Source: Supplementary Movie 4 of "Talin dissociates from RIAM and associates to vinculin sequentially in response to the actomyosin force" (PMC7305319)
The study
The authors use purified proteins, with no cells, to test how force from actin and myosin II affects the binding of two partners, RIAM and vinculin, to different domains of the adhesion protein talin. Talin constructs are immobilised on glass in micropatterned disks (designed 5 µm wide, 30 µm apart) and keep a C-terminal actin-binding domain through which actomyosin can pull.

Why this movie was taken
It tests the talin R1-R2-R3 construct with RIAM. Three panels are stacked: top, mCherry-RIAM 1-306 without actomyosin (control); middle, mCherry-RIAM 1-306 with actomyosin (AM); bottom, Alexa647-labelled actin in the AM condition. Conditions: 100 nM RIAM, 2.4 µM actin (1% labelled), 50 nM myosin II. All panels use the fire colour table, an intensity scale from dark blue (low) through purple and orange to yellow-white (high); colours do not distinguish proteins. One image every 20 s, clock from 0 to 1200 s. Scale bar 10 µm.

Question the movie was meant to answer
Does the RIAM signal on the talin-coated disks behave differently with and without actomyosin, and how does any difference relate in time to the actin signal?

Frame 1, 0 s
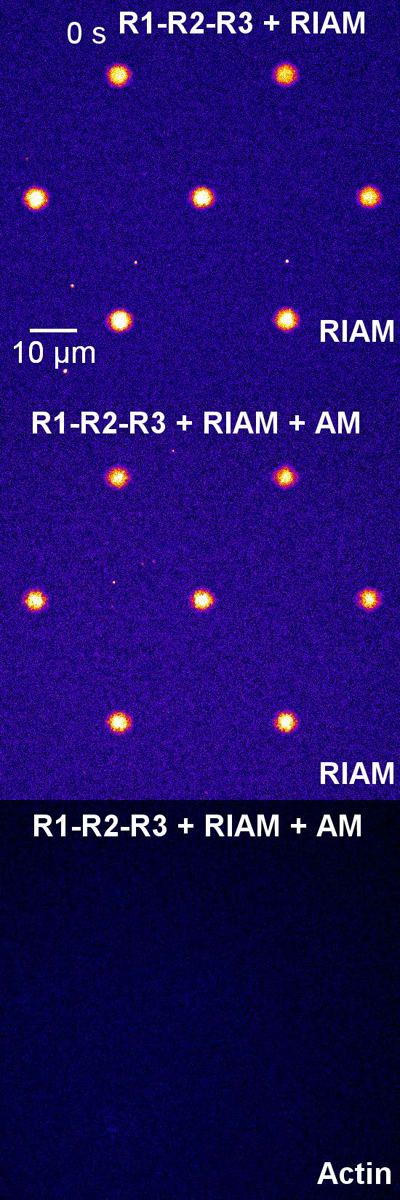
Talin couples integrins to actin, and its rod is a chain of helical bundles that can work as force-sensitive switches. Other work shows that RIAM docks onto folded bundles, including R2 and R3, whereas vinculin needs helices that are buried until the bundle opens. R3 is the weakest rod bundle and unfolds at about 5 pN [PMC4941051]. Here immobilised R1-R2-R3 keeps a C-terminal actin-binding domain, so actin filaments moved by myosin II could grip that end and stretch the bundles against the glass. The experiment asks whether such pulling changes RIAM binding.

At 0 s, talin is already loaded with RIAM in both conditions: mCherry-RIAM is concentrated on all seven disks in each field, well above the haze that probably comes from RIAM free in solution. This implies that RIAM's sites are accessible, as expected if the bundles are folded and unloaded. Disks differ somewhat in brightness, probably reflecting uneven talin density, so each is best compared with itself over time. The centres of the brighter disks sit near the top of the intensity scale, so small changes there could be hidden.

Actin shows no network. Only the lower left disk carries a trace of actin, barely above the surrounding haze, perhaps the first short filaments caught by talin. Most actin is probably still monomeric, although short filaments could go unseen with 1% labelling. Talin therefore shows no sign of being under actomyosin load, making this close to a pre-force baseline.

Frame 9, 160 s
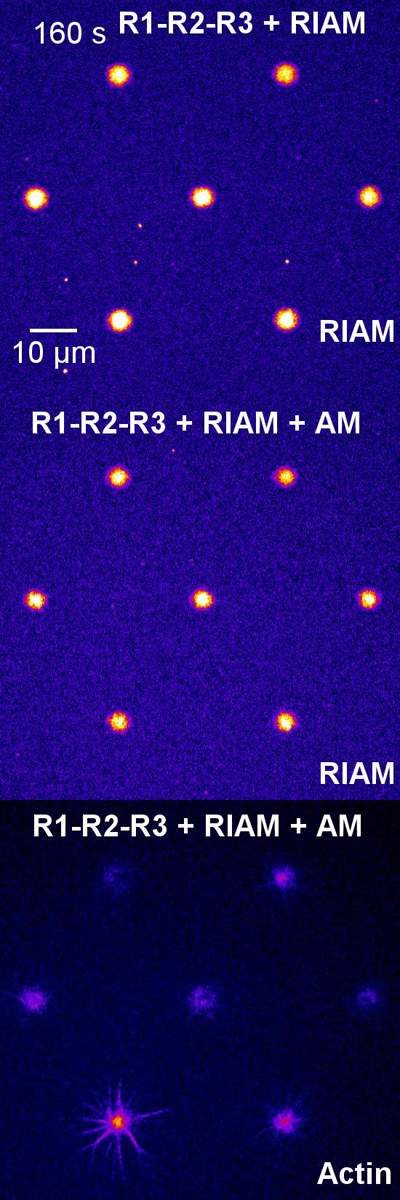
Actin is now polymerising and being captured by talin, so the mechanical link is forming. It gathers on the lower left disk from about 40 s, clearly by 60 s, and on all seven by 120 s, while the glass between stays nearly empty. Several disks start with a ring of actin that fills inward, perhaps because filaments from solution are caught first at the disk edge and myosin then draws them together. The earliest disk goes furthest: by 160 s it has a dense core with straight radial cables, an aster that probably reflects myosin II bundling and sliding filaments against anchored talin.

RIAM starts to leave in the same order and in the same place. The lower left disk, first to capture actin, has lost about a tenth of its RIAM by 100 s and nearly a fifth by 160 s, while the upper left disk, one of the last, has hardly changed. On each disk the outer rim fades first: by 160 s rims are down by about a fifth on average, whereas centres have barely changed, although their near-maximal signal could hide a small loss. This matches the actin first caught at the rim. Control disks and their rims hold steady, which argues against simple bleaching. The first RIAM could be leaving as bundles at the rim stretch, but actin masking RIAM's sites remains possible.

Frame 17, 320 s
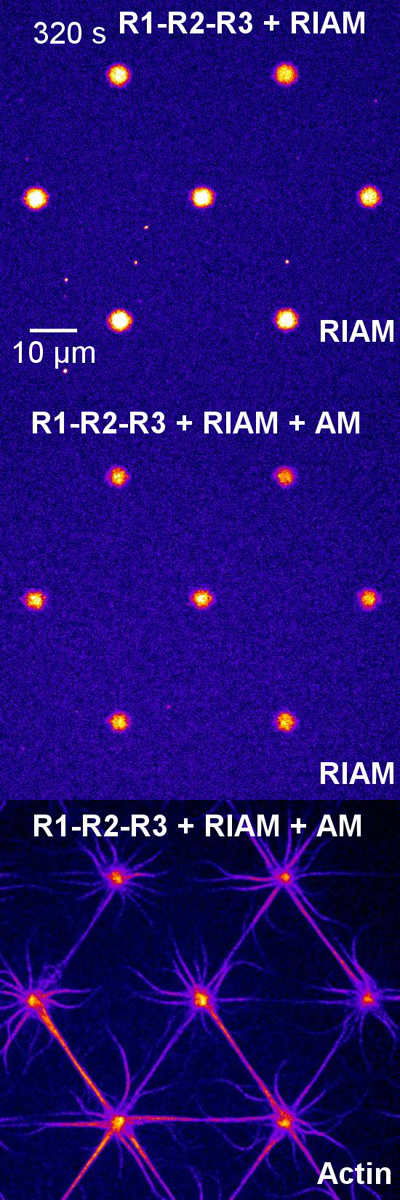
Actomyosin is now linking the talin disks into a contractile network while RIAM leaves them. By 220 s six disks carry asters; the last follows by about 260 s. Their cables lengthen, first meet those of neighbours around the lower left disk at 220-240 s, and merge into bridges that straighten and thicken by 300-320 s. Free-ended cables stay curved, so the straight bridges are probably under tension, with myosin II pulling anchored disks against each other.

RIAM dims on all seven disks with actomyosin, to about 65-75% of the starting signal by 320 s, while control disks stay bright, which strengthens the case for real loss. The decline is gradual and starts before bridges form, so contraction within each aster may already load talin. Disks reach a one-tenth loss in nearly the same order as they captured actin, from about 100 s on the lower left disk to about 200 s on the upper left one, as local action by each disk's own actin would predict. Probably the bundles that hold RIAM are unfolding, destroying its folded docking sites. Substantial RIAM remains, perhaps on talin that is not pulled, and masking by dense actin is still possible.

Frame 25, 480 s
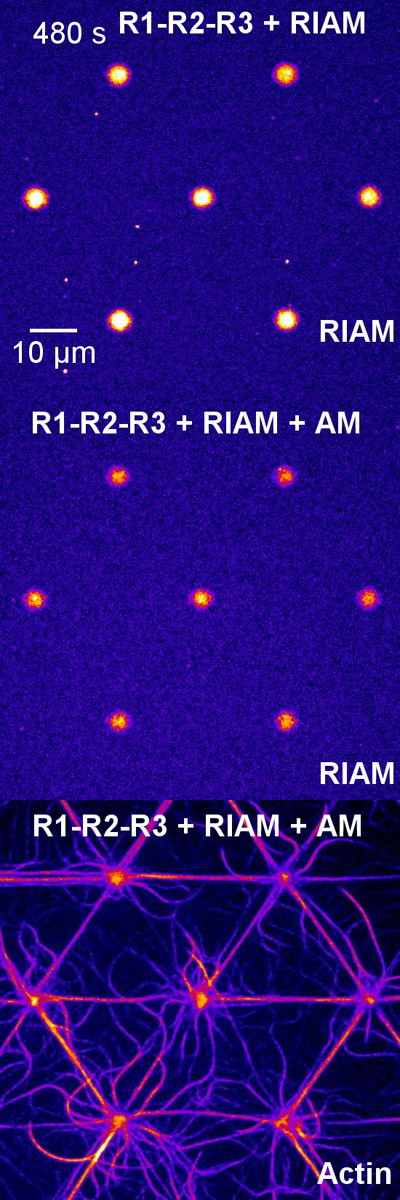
The actomyosin network is now remodelling under load: bridges between talin disks form, fail and re-form while RIAM keeps leaving. Between 360 and 420 s, straight bridges tighten along the horizontal rows, joining the two upper disks and linking the left, central and right disks. The cable from the central disk to its lower right neighbour thins at 380 s and lets go near the central disk by 400 s. A strand from the lower right disk joins the horizontal bridge beside the central disk by 440 s and is no longer taut by 480 s. The thin cable between the central and upper left disks also fades from 380 s and is essentially gone by 460-480 s. Myosin II tension has probably broken these actin bundles or their talin anchorage. Meanwhile, long wavy filaments fill the gaps, probably slack polymer still growing, while the main bridges stay straight and taut.

RIAM falls further on all the actomyosin disks, to about 55-62% of the starting signal, gradually and without a step when bridges fail, so many contacts probably share the load on each disk. Control disks hold steady, including the dimmer one that is not near the top of the intensity scale. Actin in the disk cores does not clearly increase as RIAM declines, which weakens the masking explanation and favours loss of folded binding sites. Unfolding itself remains inferred, and some RIAM persists.

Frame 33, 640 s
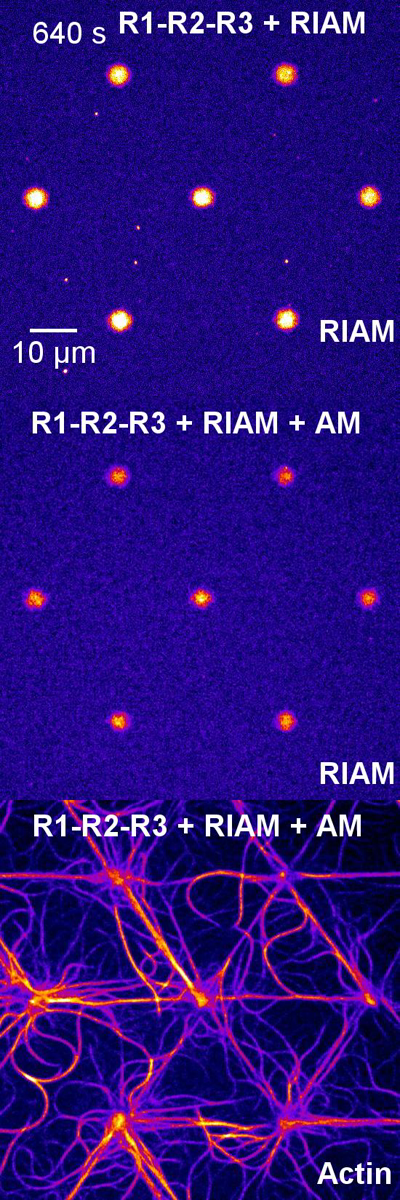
The actomyosin network keeps breaking and rebuilding its bridges, while the loss of RIAM from talin slows. The bridge between the central disk's left neighbour and the lower left disk thickens until 560 s and is gone by 580 s. Bright, bent actin remains near the lower disk, consistent with a loaded bundle that snapped or tore free and went slack. The horizontal bridge to the central disk kinks at 500 s, then is straight and thick again by 580 s. A bundle extends from the central disk toward its upper left neighbour and, after rearranging, becomes a thick, straight bridge by 640 s, probably as myosin II gathers filaments and takes up slack.

RIAM dims only slightly further with actomyosin, while control disks stay roughly steady. No clear rebound follows the rupture, so remaining cables probably keep enough talin stretched. The residual RIAM may mark unpulled talin, or a balance between bundles unfolding and refolding; these frames cannot separate the two.

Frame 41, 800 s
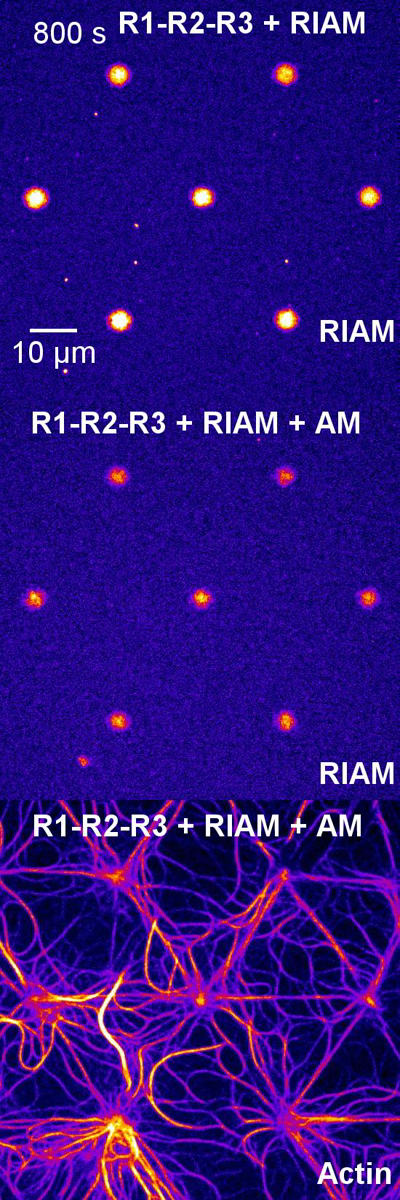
The talin-anchored network keeps turning over while RIAM loss slows to a near-plateau. The thick bridge from the upper left disk to the central one frays into several strands from about 680 s and thins, but strands still tie the two disks together at 800 s. A straight bridge from the central to the lower right disk is re-formed by 720 s; by 740 s it has loosened into strands that gather at a bright node just short of the lower right disk, and it is no longer a single cable by 760 s. Strands between the upper right and central disks, meanwhile, gather into a straight bridge by 800 s, probably as myosin II zips them together. A very bright, curved bundle appears between the two lower disks by 680 s and sweeps toward the gap between the left and lower left disks by 760-800 s, probably slack actin released by a rupture.

RIAM dims little further with actomyosin, and controls stay bright. The left disk loses much of its dense actin core by 780-800 s without RIAM clearly recovering, which further weakens masking; surviving cables may keep talin stretched, or refolding and rebinding may be slow. One off-disk RIAM spot, beside the lower left aster at 800 s, could be an aggregate.

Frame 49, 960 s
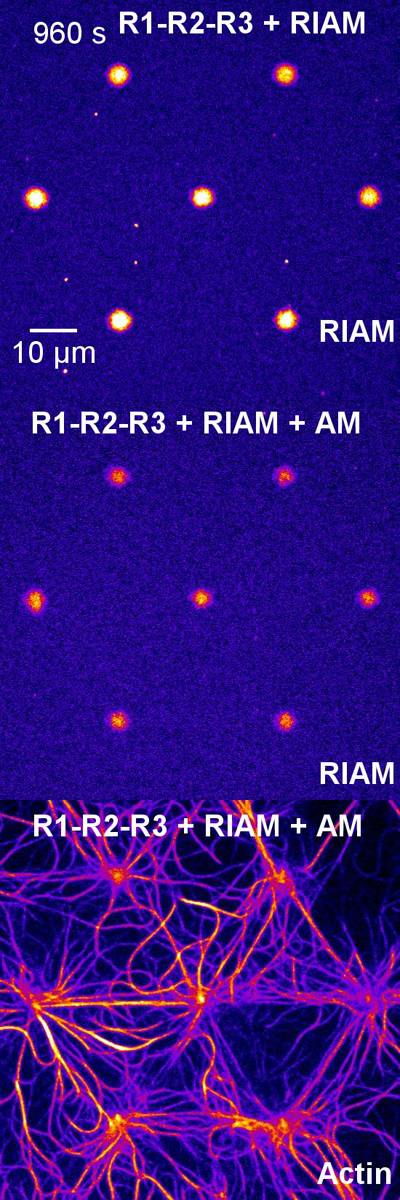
The actomyosin network goes through large ruptures, yet RIAM does not return to talin. At 860-880 s, cables tie the lower right talin disk to both the central and right disks, and a side strand pulls a Y-shaped kink into the first, which shows tension passing through actin junctions as well as directly between disks. By 940 s that kinked cable has failed, leaving crumpled actin in a nearly cleared gap, while the link to the right disk thins to a few strands but holds. A new multi-stranded bridge gathers between the central and right disks. The most abrupt failure is on the other side: a broad bundle joins the left and lower left disks at 900 s, and by 920 s it has let go and collapsed toward the left disk.

RIAM keeps slipping slowly on most disks and shows no general recovery. The right and lower right disks also lose the sharp actin core of their asters by 880 s without regaining RIAM, which is hard to explain by masking. Remaining contacts probably keep talin stretched, or rebinding is slow. The left disk alone gains a bright patch at its edge at 940 s and looks larger at 960 s. An off-disk RIAM spot lies beside a bent actin bundle near this disk at 920 s, and at 940 s the patch coincides with a bright actin dot, so an aggregate dragged in by actin is more likely than rebinding. Controls remain bright.

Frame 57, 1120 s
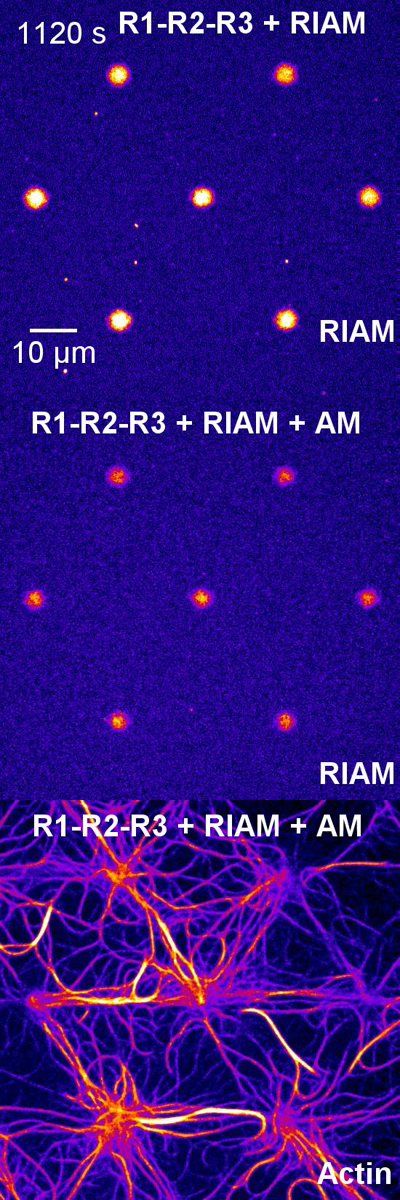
Myosin II keeps moving tension among the talin disks without restoring RIAM. By 980 s, strands of the bridge between the central and right disks are drawn up into an arch toward the upper right disk. By 1020 s that bridge is gone, while the upper right-to-right bridge is thick and carries a dense actin node midway, probably filaments gathered by myosin II away from any talin. This bridge then thins, and by 1100-1120 s strands again run straight from the central to the right disk. The right-to-lower right bridge, which had survived the earlier ruptures, is lost by 1100 s, while a thick bridge between the left and lower left disks is rebuilt by 1040-1060 s.

Between the two lower disks, a bright closed loop of slack actin is present at 980 s and absent at 1000 s. Another bright, curved bundle follows from 1020 s, and by 1120 s a thick bundle spans most of the gap.

The left disk's RIAM patch behaves as an aggregate: it becomes a bright spot at 980 s, sits off the disk with a matching actin spot at 1020 s, and is gone by 1040 s. The disk beneath stays dim and controls stay bright, so RIAM shows no sustained recovery.

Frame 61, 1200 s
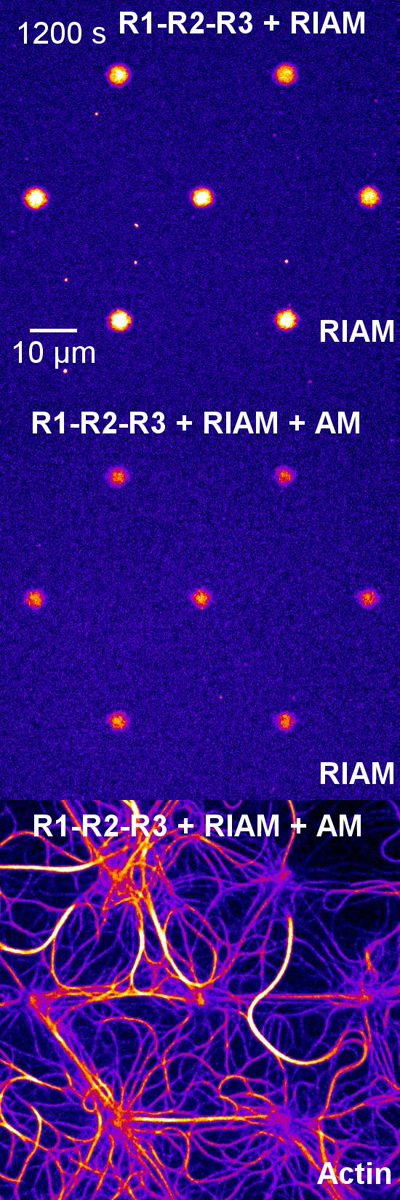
Myosin II is still rebuilding the links between talin disks as the recording ends, and RIAM stays low. The upper right-to-right bridge has gone by 1140 s, leaving looped actin. Strands between the upper right and central disks gather into a thick, straight bridge at 1140 s, but it kinks at 1160 s and has largely come apart by 1180 s. Meanwhile the curved bundle between the two lower disks straightens into a taut bridge by 1160 s and holds, probably as myosin takes up its slack. A very bright, free-ended bundle appears between the central and right disks at 1180 s and bends further, so it probably carries little load.

RIAM neither recovers nor falls clearly on any actomyosin disk in this last interval. These disks end at about 42-48% of their starting signal and control disks at 94-98%, although the brightest disks were near the top of the scale, so exact losses are uncertain. Over the whole movie, RIAM loss follows actin capture and aster growth, not individual bridges. This fits sustained pulling that unfolds RIAM's docking bundles, though unfolding is inferred. Actomyosin remains active throughout, so reversibility is untested.

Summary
Talin couples adhesions to actin, and its rod bundles can switch partners when stretched. At 0 s RIAM is concentrated on all talin disks, with no visible actin network, as expected if the R1-R2-R3 docking sites are folded and accessible. With actomyosin, actin gathers clearly on the first disk at about 60 s and on all seven by 120 s, often first as a ring at the disk rim. Asters form between about 160 and 260 s, and cables join neighbouring disks from 220-240 s. RIAM begins to fade within the first 160 s, rim first, falls to about 65-75% of its starting signal by 320 s and 55-62% by 480 s, then declines more slowly. After 800 s most disks still lose another 5-13%, against 1-3% in controls, so this is a near-plateau.

Myosin II probably drives the continuing turnover of bridges, which tighten, fail and re-form until 1200 s, without matching steps in RIAM. Control disks stay bright throughout. The simplest account is that many actin contacts stretch talin within each aster, unfolding the bundles that hold RIAM. Unfolding itself was not imaged.

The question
Yes, RIAM behaves differently: it leaves talin disks under actomyosin but persists on controls. By 1200 s all seven actomyosin disks are at about 42-48% of their starting signal and controls at 94-98%. RIAM loss begins in nearly the same order as actin capture: the lower left disk, first to gather actin, has lost a tenth of its RIAM by about 100 s, and the upper left, among the last, by about 200 s. Onset is thus tied to each disk's own actin and precedes most bridges. Each condition is one field, and clipping at the top of the scale makes exact losses uncertain, but unclipped disks and rims show the same difference.

The cause is answered only partly. Steady controls argue against simple bleaching, and disks that lose their dense actin core do not regain RIAM, which weakens masking. Companion movies of this study help: with R1-R2-R3, vinculin head gathers on disks as RIAM leaves, as expected if buried helices open, so actin does not block all access. With R7-R8, disks gather dense actin but lose only about 10-16% of their RIAM signal. However, no panel here has actin without myosin activity, so force is not separated from actin binding.

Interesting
First, RIAM does not recover when bridges rupture, notably at 920-940 s. In single-molecule work, unfolded talin bundles refold quickly at very low force, but many do not refold while held above about 5 pN [PMC4941051]. Continued pulling within each aster is therefore more likely than slow refolding, though slow rebinding is possible. I am fairly confident of the observation, less of the cause. Cutting bridges by laser, then inhibiting myosin, would separate local from inter-disk load and test reversibility.

Second, RIAM leaves the rim of each disk before the centre, where actin is also often first caught. Talin at the edge may be gripped and pulled first. The rim loss is clear, but near-maximal signal in the centres could hide early loss there. Repeating this with less RIAM or lower gain, alongside a talin force sensor, would test it.

Third, some RIAM remains on every disk at 1200 s. It could mark talin that actin never grips, or bundles cycling between folded and unfolded. The residue is clear; its origin is unknown. Photobleaching recovery and varying myosin dose could distinguish these.

Fourth, very bright, curved and sometimes free-ended actin bundles appear from about 680 s. Ruptured cables may remain as slack bundles, perhaps because no depolymerising factor is listed, but individual bundles can vanish within 20 s, as the loop at 980 s does, so some may drift out of view or be pulled into other cables. This is a guess. Imaging labelled myosin and adding cofilin would test it.

